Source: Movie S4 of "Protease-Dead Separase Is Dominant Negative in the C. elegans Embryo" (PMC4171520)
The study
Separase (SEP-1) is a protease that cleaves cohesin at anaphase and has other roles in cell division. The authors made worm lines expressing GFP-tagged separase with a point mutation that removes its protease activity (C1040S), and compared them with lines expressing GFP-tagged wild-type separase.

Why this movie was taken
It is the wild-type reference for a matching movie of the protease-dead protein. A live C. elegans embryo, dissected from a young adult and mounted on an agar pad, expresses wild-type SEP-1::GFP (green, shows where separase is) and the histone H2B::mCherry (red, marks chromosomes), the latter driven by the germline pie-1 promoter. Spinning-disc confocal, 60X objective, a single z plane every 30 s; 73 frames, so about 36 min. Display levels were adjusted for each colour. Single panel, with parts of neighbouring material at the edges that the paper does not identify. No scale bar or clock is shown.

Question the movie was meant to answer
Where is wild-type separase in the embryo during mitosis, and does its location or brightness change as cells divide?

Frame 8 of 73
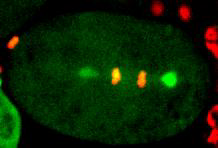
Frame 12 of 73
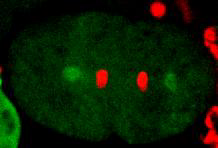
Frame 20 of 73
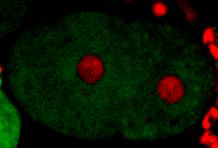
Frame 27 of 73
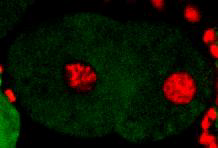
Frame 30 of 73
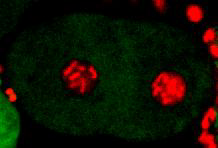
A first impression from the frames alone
Separase drops from the spindle around anaphase onset as the centrosomes light up. Seen: an intense SEP-1 spindle zone is lost within about a minute while weak centrosome foci become the brightest SEP-1 structures. In AB the spindle level is already down at frame 36, before sisters are apart at frame 38. Known: securin is destroyed at this time; it is not imaged here. Inference: the switch could report a change in separase's partners or phosphorylation, transport toward poles, or separate recruitment from cytoplasm. As the notes report a similar centrosome rise with intact plates in the protease-dead movie, cohesin cutting by the tagged protein is probably not needed.

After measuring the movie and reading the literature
Separase leaves spindle, brightens centrosomes before chromosomes fully part
In dividing worm embryos the chromosome-separating enzyme separase fades from the spindle while it brightens at the centrosomes, and in one embryo carrying a dead form of the enzyme the spindle was already half empty one to two and a half minutes before the delayed chromosomes fully came apart.

Cause was not testable here: nothing that drives anaphase, moves cargo or builds centrosomes was imaged or blocked. What follows rests on one embryo per genotype.

The switch itself is real. In the wild-type zygote, separase beside the plate falls from 202 to 45 grey levels in one minute (frames 5-7) and the poles rise from 50/63 to 134/182 (frames 4-6). In P1 the spindle falls from 189 to 35 while the poles rise from 39/85 to 156/230 (frames 40-42). Neighbouring tissue stays flat. AB is only partial: its spindle is tilted at frame 36 and sisters are already apart at frame 37. Pole brightness also dips and swaps sides, as expected for a spindle rocking through one plane.

All three divisions of the protease-dead embryo repeat it. With one separation test applied to every cell, spindle signal passes half 1, 2.5 and 1 minute before sisters fully part (zygote, AB, P1); in wild type the two fall in the same frame in 2 of 2 divisions. The decline starts at metaphase plate width in 3 of 3 mutant divisions. Full separation is therefore not the trigger. The lead is modest, however: in the mutant zygote plate widening begins in the half-loss frame. Since these embryos also hold untagged active separase, cohesin cleavage or other proteolysis remains possible. The first reader's claim holds only for the tagged protein.

The source of the centrosome signal is unresolved. Poles begin rising with a full spindle in wild-type zygote and mutant AB, which favours separate recruitment, but in wild-type P1 both change together and most values are clipped. A cytoplasmic rise of about 6% is too confounded to count: cytoplasm also rose when the spindle filled, and the mutant shows about 3%. I lean only slightly to exchange over transport.

The source paper names the locations and prints before and after stills as Figure 1K-L without describing the switch. Figure 5 and both supplements are unrelated. Wild-type meiosis lacks centrosomes and cannot test it.

The nearest work, PMC10760073, shows APC/C-timed movement of separase to poles in worm meiosis; human centrosomes gain separase in anaphase (PMC4191886); worm mitotic separase shifts from centromere to chromatin (PMC3722485). What remains is a mitotic centrosome instance, and its modest lead over delayed sister separation. Two likely relevant papers could not be found.

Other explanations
(1) Poleward transport along microtubules as main source, about 35%. For: timing; signal between spindle and poles; PMC10760073 suspects active transport; in wild-type P1 pole rise and spindle fall are the same frame (f41). Against: poles begin to rise with the spindle at its clipped maximum in wild-type zygote f5 (1 of 2 wild-type divisions) and in mutant AB f38-39 (lower pole 32 to 139 while spindle sum rises 48k to 78k). Mutant zygote and P1 poles are already 82-165 when the spindle is full, so they do not give an order for the rise. In-plane pole gain is smaller than spindle loss (zygote f5-7 about 4k against 64k; f5-9 about 19k against 71k; both clipped, one plane, not a mass balance). Cytoplasm rises 37.9 to 40.2 (f5-8), but this is weak: it also rose at f1-2 as the spindle filled (32.6 to 37.5), was already drifting from f4, and in the mutant rises only 44.6 to 45.8 (f11-14). Human centrosomal separase does not drop on microtubule depolymerisation (PMC4191886).
(2) Focus/rocking for the whole effect, under 10%. Explains pole fluctuations and AB f36; does not explain the same order in 5 divisions with plates in focus.
(3) Pericentriolar growth only, about 15%. No PCM marker, so untested; P1 pole 39 to 143 in 30 s is abrupt.
(4) Consequence of full sister separation, about 5%; of cohesin cleavage or another proteolytic event, about 20%. S3 embryos are sep-1(+) (Fig 1 legend) and contain untagged active enzyme; cleavage was not imaged.

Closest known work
Nearest: PMC10760073 (opened), worm meiosis I: separase enriches at spindle poles about 30 s before anaphase, then midbivalent; APC/C-dependent; with non-degradable securin relocalisation on the spindle occurs although chromosomes do not move. Same principle. Differs: meiosis, acentriolar poles.
PMC3722485 (opened by keyword), worm embryo mitosis: shift from centromeres to bulk chromatin at the metaphase-anaphase transition; weak pericentriolar signal throughout the cycle. Same transition; differs in no centrosome rise.
PMC4191886 (opened), human cells: centrosomal separase from prometaphase, enhanced in anaphase, active before anaphase onset, microtubule independent. Same rise; different species.
PMC12426773 (opened): SEP-1::GFP measured on worm anaphase centrosomes and chromatin; no time course in the passages read.
PMC4171520: the source (opened).
Left as new: in worm mitosis, the centrosome rise timed against spindle loss, and its lead over delayed separation in protease-dead embryos (one embryo). Bembenek 2010 and Bai & Bembenek 2017 were not found in the collection, remain unchecked, and may show this.

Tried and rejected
My earlier lead of 1.5-2.5 min: the common separation test gives 1, 2.5 and 1 min. Pole-before-spindle as a general order: 2 divisions only, same frame in wild-type P1. Cytoplasm rise as proof of release: too small and confounded. AB f36 as early spindle loss: tilted spindle, f37 already anaphase. Mass balance: single plane, clipping. Absolute WT/PD brightness: separate display scaling. Green on chromatin as bleed-through: red chromatin is dark in green at f12. Meiosis (S2) as a test: no centrosomes.

